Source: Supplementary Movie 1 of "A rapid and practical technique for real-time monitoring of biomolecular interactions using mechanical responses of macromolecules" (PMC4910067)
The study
The authors use micromachined silicon tweezers, with two sharp aluminium-coated tips, to handle bundles of DNA and measure their mechanical properties while the surrounding solution is changed. No cells are involved.

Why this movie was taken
It films the DNA capturing procedure. A 5 µl drop of purified λ-phage DNA (molecules about 16 µm long) sits on a PDMS device. The tips, with a gap of 8-12 µm, are placed in the drop under an AC voltage (1 MHz, 3.2-4.8 V peak to peak). The device carrying the drop is then moved sideways so that the tips leave it. The paper says its movies were shot with an EMCCD camera on an inverted microscope. The last frame has a bright background and a 20 µm scale bar; the first is mostly dark. Illumination changes and any DNA dye in this movie are not stated (YOYO1 was used elsewhere in the study). Frame interval and playback speed are not stated.

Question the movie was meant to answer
What happens at and between the two tips as they are brought into the DNA drop and moved out of it?

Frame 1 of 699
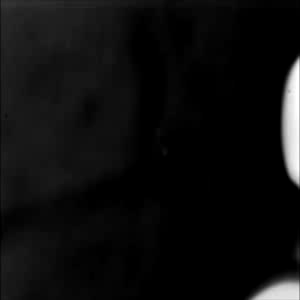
The system is purified λ-phage DNA in a small drop, facing a pair of aluminium-coated silicon tips that serve as both electrodes and mechanical grippers. In free solution, each 16 µm double helix normally collapses by thermal motion into a loose coil about a micrometre across, its charged phosphates surrounded by mobile counterions. In other work, a strong MHz field polarises this ion cloud. The induced dipole aligns and stretches the molecule and draws it toward the steepest field, at the tip edges, while the rapid alternation cancels net electrophoretic drift. A stretched λ molecule is long enough to span the 8-12 µm gap, and aluminium can hold its ends. The experiment probes whether many molecules bridge the tips in parallel and survive as a bundle when the drop is moved away and its liquid surface sweeps across them.

Here no capture can be seen: I cannot identify the tips, their gap or a DNA strand. Two smooth, rounded bright areas interrupt an otherwise dark field, probably light passing through or around curved liquid or device surfaces, whose refraction could darken the rest. They are far too large to be individual DNA molecules. Whether the tips are already wet or the voltage is on cannot be told, so this serves only as a starting reference.

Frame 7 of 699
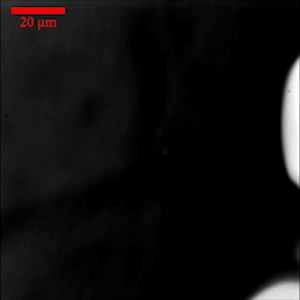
The system is holding still: no DNA bundle appears, no tip can be seen moving, and the large curved boundaries keep their position and shape, so no liquid surface sweeps through the view in this interval. If a drop edge lies here, its surface tension and contact with the device are in balance, and the sideways withdrawal has not visibly begun.

The scale now shown makes the field about 110 µm wide, so an 8-12 µm gap would take up roughly a tenth of it, and a fully stretched λ molecule about a seventh. Two faint, stationary specks near the centre lie about 6.5 µm apart. Nothing visible joins them and nothing marks them as tips, so they may simply be features of the device surface or the optics. Their emptiness says nothing about DNA, because a single double helix is only 2 nm thick and would give almost no contrast without a dye; only a thick bundle would probably show.

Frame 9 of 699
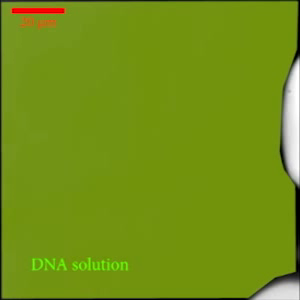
The DNA system itself has not visibly changed: the bright boundaries keep their position and shape. What is new is the authors' identification of the dark expanse as DNA solution. The even tint is a drawn overlay, so it reports neither fluorescence nor DNA concentration, and its sudden appearance is not liquid arriving.

This revises my first note: the rounded bright areas are left out of the marked solution, so they are probably air or device beyond its edge rather than light coming through the drop. A 5 µl drop is millimetres across, so this view probably covers only a small part near its margin. The λ molecules within it should be dispersed as hydrated coils, far too thin and loose to show here. The tips have not been identified, so it cannot yet be told whether they are immersed, and neither capture nor withdrawal is visible.

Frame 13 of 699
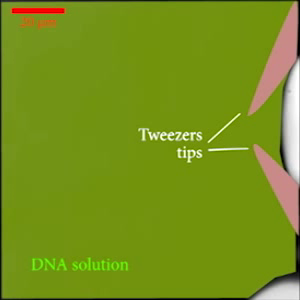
The tweezers are already immersed in the DNA drop: the authors now outline two tapering tips whose ends lie inside the marked solution, roughly 12 µm from its curved edge. The outlines are drawn on, so the tips did not arrive in this interval, and neither they nor the drop edge visibly moves.

The tip ends are about 11 µm apart, within the stated 8-12 µm. A fully stretched 16 µm λ molecule could bridge them with about 5 µm left to lie on the aluminium. If the voltage is on, the average peak field across the gap would be roughly 0.15-0.2 V/µm, stronger at the sharp ends, where DNA should be drawn first. The bright area between the arms is probably air, its rounded edge a meniscus where solution wets them. No bridging DNA can be judged beneath the overlay.

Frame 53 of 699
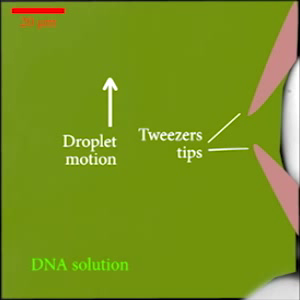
Withdrawal of the DNA drop has probably just begun. The authors mark its direction with an arrow running roughly parallel to the gap, from the lower tip toward the upper one. Late in this interval, the bright area in the corner below the lower arm slowly spreads a couple of micrometres into the marked solution. This fits the drop's trailing edge being carried along, with air following behind, though the static overlay blurs that boundary.

The meniscus between the arms does not visibly shift, probably because it clings to the stationary tweezers while the device slides beneath. If the drop keeps moving this way, its surface should reach the lower tip first and then cross the gap. Any DNA anchored at both ends would then be swept along its length. In molecular combing, a receding meniscus straightens end-attached DNA and leaves it behind, and capillary forces could likewise gather parallel strands into a bundle here. So far the tips remain inside the marked drop, and no bundle can be seen.

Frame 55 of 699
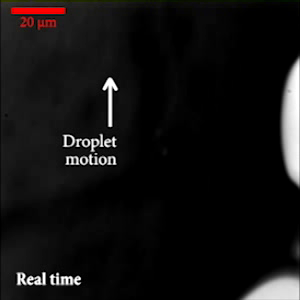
The tips are still wetted by the DNA solution, and withdrawal remains in its first, slow stage. With the overlay lifted, the meniscus between the arms keeps its position and shape, so it remains held on them by capillarity. The bright area below the lower arm appears about 1 µm farther into the drop; part of that may be its blurred edge coming out from under the overlay, but it continues the slow spread of the previous interval, as expected if the drop has begun to move. The faint central specks stay put, so they are either not on the moving device or the device has hardly slid so far.

The gap is uniformly dark, and even the micrometre-thick tips cannot be distinguished, probably because the curved liquid surface deflects light away. Missing strands here therefore say nothing about whether DNA has bridged the tips. The authors now mark the sequence as real time, so later motion should show the true pace of withdrawal.

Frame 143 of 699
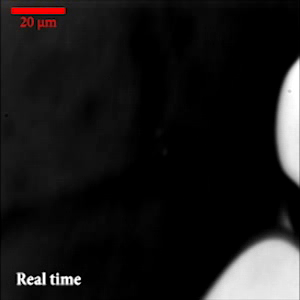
Withdrawal is now clearly under way: the device carries the drop off while the tweezers stay put, and air follows behind. The drop's trailing edge, below the lower arm, advances about 14 µm in the authors' direction of motion, slowly at first and then fairly steadily. The specks stay fixed throughout, so they probably lie in the optics and cannot report device motion.

The solution between the arms behaves differently. Its meniscus keeps its contact with both arms but bulges only about 2 µm toward the tips, probably because the moving drop begins to draw liquid out while wetting holds the rest. A dark strip and a growing faint wedge remain between the advancing air and the lower arm, probably liquid climbing its side as a curved meniscus.

The tips therefore seem still wetted. The receding surface has not visibly swept the gap, so any bridging DNA is still hidden and its attachment untested.

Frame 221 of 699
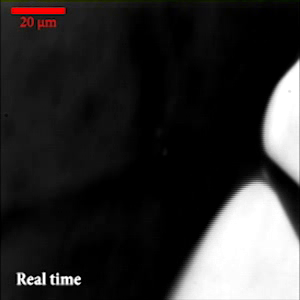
The drop is leaving the tweezers faster, and air is now uncovering the lower arm from both sides. The trailing edge below that arm advances about 21 µm, nearly half of it in the last quarter of the interval. The device may be moving faster, or the contact line may be breaking free where surfaces had held it. The front also narrows, as expected if wetting makes the liquid lag beside the arm. The faint wedge travels ahead of it along the arm, consistent with a thin, receding liquid meniscus.

The meniscus between the arms retreats about 5 µm toward the tips, with a similar late acceleration, and becomes lopsided, reaching farthest toward the tips near the lower arm. It is therefore no longer simply held by wetting: the departing drop is probably draining this pocket. The lower arm now stands out as a dark taper between two air regions, but the tip ends remain in the dark liquid. The gap has not visibly been swept, so DNA capture remains unresolved.

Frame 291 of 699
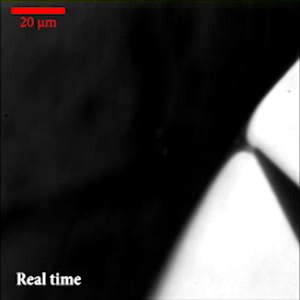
The drop is now held to the lower tip by a narrow neck of liquid, and withdrawal has almost stopped. Early in the interval, air below the lower arm advances about 11 µm and the meniscus between the arms retreats about 6 µm, exposing the arm as a taper ending near the tip outlined earlier. This supports the prediction that the drop's surface would reach the lower tip first.

Both fronts then barely move. Wetting probably pins the liquid at the sharp end, but the trailing edge farther from the arm also slows to a creep, so the device has probably been slowed. In another study with such tweezers, the lateral speed was cut from 20 to 1 µm/s once the first tip was out, to extend the attached DNA better (PMC6444744). The grey neck, about 3 µm wide, holds liquid and perhaps the tip end; nothing in its shape yet tells whether it also contains DNA.

The meniscus between the arms now lies close to the gap. DNA anchored across it would be near the air-water surface, but the upper tip still seems wet and no strand is resolved, so capture remains unproven.

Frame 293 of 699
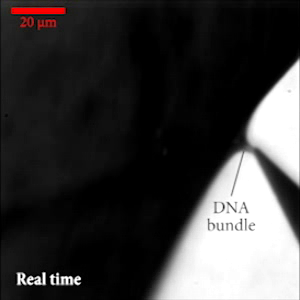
The drop and tweezers do not visibly move in this brief interval. What is new is the authors' label, which identifies the grey neck leaving the lower tip as the DNA bundle. Its shape alone had not shown whether it held DNA.

If the label is right, many λ molecules lie side by side here, with air now on both sides of their exposed stretch. The neck still probably holds a good deal of water: it is about 3 µm wide against 2 nm for one double helix, and its flared sides look like a liquid surface under tension. DNA inside could act as a wet core that holds liquid at the tip, while surface tension squeezes the strands together.

Only the lower end can be judged. The far end runs into the dark drop that still hides the upper tip, so anchoring at both tips remains unproven until that surface recedes.

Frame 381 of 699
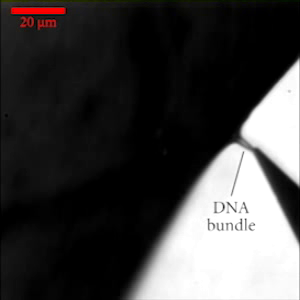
The withdrawing drop is uncovering more of the labelled DNA bundle, which stays joined to the lower tip. The trailing edge recedes slowly and fairly steadily, by about 7 µm away from the arm but only 2-3 µm beside the bundle, where liquid still clings. The exposed stretch roughly doubles to about 7 µm, along the line toward the upper tip. It now shows as a strand about 3 µm wide with darker margins around a paler core. Part of that clarity is refocusing, since the bare lower arm and the meniscus sharpen at the same moment. The double margin could be a water-coated bundle refracting light like a tiny cylinder, or separate DNA strands being pulled together by capillarity.

The meniscus between the arms retreats only about 2 µm, but its upper side straightens, probably as liquid drains down onto the upper arm's edge. The authors' real-time label disappears late in the interval without any step in the drop's pace.

A pure liquid thread normally becomes unstable once longer than its circumference, about 9 µm here, so the strand's survival does not yet tell DNA from water. The far end is still in dark liquid, so anchoring to the upper tip remains untested.

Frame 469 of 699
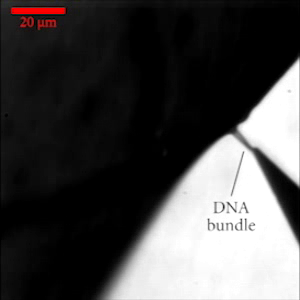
The labelled DNA bundle survives as the drop draws liquid off it, and air now exposes 9-10 µm of it, up from about 7 µm. The drop's trailing edge recedes fairly steadily, by about 7 µm away from the arms but only about 4 µm beside the bundle, where wetting still holds liquid back.

The bundle stays fixed at the lower tip and pivots there, turning by roughly 8° toward the upper tip's side. This probably means the moving meniscus carries the still-wet far end along, like a flexible tether under capillary tension. As it drains, its paler core disappears and its two dark margins merge into one strand, about 2-2.5 µm wide in the middle, as expected if a water coat thins or parallel strands are drawn together. From the first third of the interval, a shoulder emerges on the upper arm's edge about 11 µm from the lower tip, matching the outlined gap, so the upper tip's end is probably starting to emerge from its liquid coat.

The strand is now somewhat longer than its circumference of roughly 7-8 µm without beading or breaking. This favours a DNA core, but its far end still disappears into liquid, so attachment at both tips remains unproven.

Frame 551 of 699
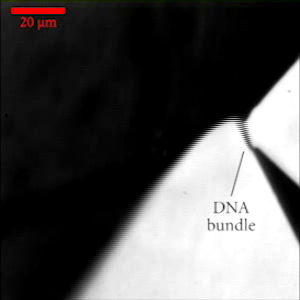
The wet upper end of the bundle has probably just broken loose, letting the DNA snap toward the line between the tips. For most of the interval the drop recedes slowly, and the bundle turns gradually at the lower tip by about 17° while a small knob of liquid lingers near the upper tip. Then, late on, the bundle swings about 10° more within a single frame and the knob vanishes, while the drop's edge speeds up by only a fraction of a micrometre. The lower arm stays crisp while the bundle and drop edge split into alternating lines, two moments interlaced in one frame, so these structures were moving fast then, not vibrating or fraying.

Liquid held by wetting beside the upper tip probably resisted the departing drop until its contact line slipped, and surface tension then pulled the strand sideways. The exposed bundle is about 10 µm long and now reaches the dark pointed end of the upper arm, close to the outlined gap. Its survival and direction strongly favour bridging, but liquid beside the upper tip still hides the anchorage.

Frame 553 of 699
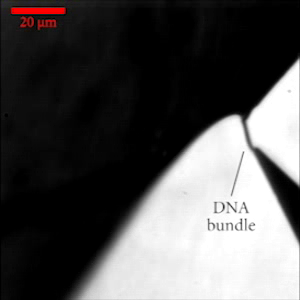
The DNA bundle has come almost to rest after its snap and has survived with its lower end still held. The strand is sharp again and lies within a couple of degrees of the farther of the two positions blended in the previous frame, so the slip was a single step completed within about one frame. It does not rebound, probably because liquid drag damps it and its upper end has caught at the upper tip, although the drop's edge keeps creeping away.

The bundle now runs about 10 µm from the lower tip to the dark point of the upper arm, close to the 11 µm outlined gap. It is about 1.5-2 µm wide and nearly straight apart from a slight bend near the lower tip, which suggests modest tension, perhaps still partly from the surface pulling at its upper end. The liquid flares out there and merges with the dark upper arm, so bridging looks likely, but direct attachment to the upper tip still has not been tested without the drop.

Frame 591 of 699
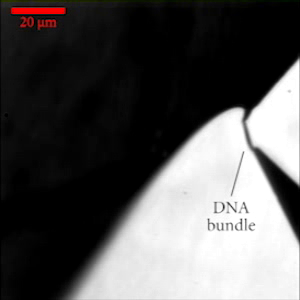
The DNA bundle now looks anchored at both tips and has come free of the drop. The solution recedes about another 2 µm, fairly steadily at first, then slows to a creep in the second half of the interval, so the device has probably slowed or paused, or the contact line has caught again. As the liquid withdraws, its surface passes the bundle's upper end and climbs the upper tip, leaving air along both sides of the whole 10 µm strand and of the last few micrometres of that tip.

The bundle no longer follows the drop. Its upper end stays where it was while the meniscus moves on, whereas earlier the receding surface made it swing. It meets the dark upper point at a distinct angle, which suggests a solid attachment, since a free liquid thread would be pulled straight. This largely answers my doubt about the upper anchorage, although a thin water film could still coat the junction and strand, adding to the roughly 1.5 µm width.

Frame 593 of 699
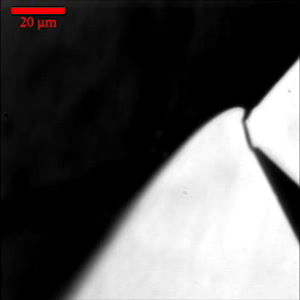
The DNA bundle stays in place between the two tips, and neither it nor the drop's surface visibly moves in this brief interval. Only the authors' label has gone, so its removal says nothing about the DNA.

The bundle keeps its roughly 10 µm span, its angled junction with the upper tip and its slight curve near the lower one. With the receding surface no longer pulling on it directly, that persistent curve suggests the strand is not stretched tight. It may be slightly slack, or joined to the side of the lower tip, or shaped by a little water left in that corner. The drop still wets the upper arm a few micrometres behind its tip, so the tweezers have not fully left the liquid even though the bundle itself is in air. This interval is too short to show whether residual water is evaporating from the strand.

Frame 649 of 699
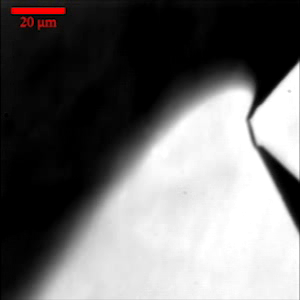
The DNA bundle survives a second sudden retreat of the drop, strengthening the case that it is anchored to both tips. For most of the interval almost nothing moves, so withdrawal was paused or the contact line pinned. Then, within the last two frames, the solution recedes some 7-10 µm and bares about 10 µm of the upper tip, up from 3-4 µm. Its surface now looks broad and blurred while the tips stay sharp, so the drop is either moving during the exposure or meeting the light at a different slope.

Both tips shift together by 1-2 µm, mainly back along the arms and away from the drop, carrying the bundle with them. They begin to move while the drop's edge is still at rest, and the already bare lower arm moves with the wetted upper one, so a small movement of the whole tweezers fits better than compliant arms recoiling as liquid lets go.

The strand keeps its roughly 10 µm span, width and curve near the lower tip, as expected if the gap hardly changed and little tension was added. Liquid still wets the upper arm farther back.

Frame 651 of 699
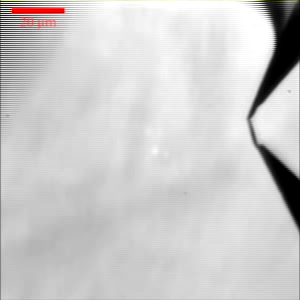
The drop has now let go of almost the whole visible part of the tweezers, leaving the DNA bundle suspended in air between the two tips. Within two frames its edge retreats by at least 60 µm, far faster than the earlier creep. Away from the arms it survives only in a far corner as alternating lines, two moments combined in one frame: still there at one, already gone at the other. Liquid held by wetting probably lost its grip and was pulled into the departing drop by surface tension, perhaps helped by faster device travel.

The upper arm is bare for nearly 30 µm, up from about 10 µm, with dark liquid still flaring around it farther back. Both tips move by only about 0.5 µm, in the drop's direction of travel, and the bundle keeps its roughly 10 µm span, width and slight bend. Its ends therefore hold without visible stretch or slippage, strong evidence for anchorage at both tips, though a residual water film remains possible.

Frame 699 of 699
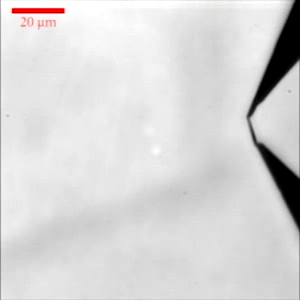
The capture is complete: the DNA bundle hangs in air between two tips that have left the drop, and no bulk liquid remains in view. The last of the solution lets go of the upper arm early on. Its dark flare shrinks within about eight frames and is gone by sixteen, baring the arm's straight edge for nearly 50 µm, as expected if a wetting meniscus drained back into the departing drop.

While the flare drains, both tips shift by roughly 0.5 µm in the drop's direction of travel. Just after it detaches they move about 0.4 µm more, outward from the bases of the arms, and then rest. The bundle goes with them, keeping its roughly 10 µm span and slight bend. Loss of the liquid's pull or settling of the stage could cause these small shifts. The strand therefore holds without help from the drop, and both ends are firmly attached, probably by DNA on aluminium.

The strand looks darker but no thinner, and the bare arms darken too, so a change of light or focus explains this better than drying. Its width of about 1-1.5 µm implies very many λ molecules, but blur, residual water and dried salt prevent a count.

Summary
Purified λ DNA is polar, highly charged and, at 16 µm stretched, long enough to span an 8-12 µm gap. In other work, MHz fields polarise its ion cloud, stretch it and pull it to electrode edges. Here that stage is hidden: through frame 55 the immersed tips lie in dark solution and no DNA can be seen. The frame interval is not stated, so times are frame numbers; the authors label frames 55-355 "real time". By frame 143 the drop is clearly moving off, and by 291 air has bared the lower arm and the withdrawal has slowed to a creep. The authors label a wet neck at its tip as the DNA bundle at 293. The strand lengthens to about 10 µm and narrows from about 3 to 2 µm while pivoting there (381-549), then snaps into line as its wet upper end slips near 551. By 591 it meets the upper tip in air. The drop jumps away between 647 and 651, and by 699 a bundle 1-1.5 µm wide hangs between bare tips.

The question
The movie answers this partly. It clearly shows the withdrawal: the receding drop surface uncovers a strand held at the lower tip (frames 293-551), then frees its upper end (591), and the strand stays attached at both tips after the liquid leaves (651-699). It does not show the approach, because the tips are already in the drop when outlined at frame 13. Nor does it show DNA stretching, collecting or attaching, or when the voltage is on. That the strand is DNA rests on the authors' label, supported by its survival without beading or breaking. This movie has no DNA-free or voltage-free control. In the paper's Supplementary Movie 2, tips with an empty gap enter a liquid and leave it with no strand between them, so wetting alone need not leave one, but that liquid and direction of exit differ.

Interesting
First, the final strand keeps a bend near the lower tip, even after the drop has gone. The bundle may be slack or attached to the tip's side, as 16 µm molecules across 10 µm would allow. Confidence is moderate; opening the tips slowly while recording force would show when tension begins.

Second, one compact strand emerges, rather than separate threads: it first shows two dark margins around a paler core, which merge into one by about frame 469, and its wet end swings with the meniscus. Capillarity may gather parallel molecules into the bundle, which is uncertain because the immersed stage is hidden and a thinning water coat could look the same. The slow pace while the strand is uncovered fits a related protocol that slows to 1 µm/s after the first tip is out so that the receding surface extends the DNA (PMC6444744). Fluorescently dyed DNA filmed before and during withdrawal would test it, with DNA-free, voltage-free and DNase-treated drops as controls.

Third, the strand's width does not measurably change between frames 591 and 699, and its darkening is shared by the bare arms, so the movie shows no drying. In other work a bundle in air is drier and much stiffer than in water (PMC6444744), so drying may be too slight or slow to see here. Measuring width and stiffness while cycling humidity would test it. If it were solid DNA at roughly 3 nm spacing, a 1 µm bundle would hold about 100,000 helices, an upper bound given water, salt and blur.

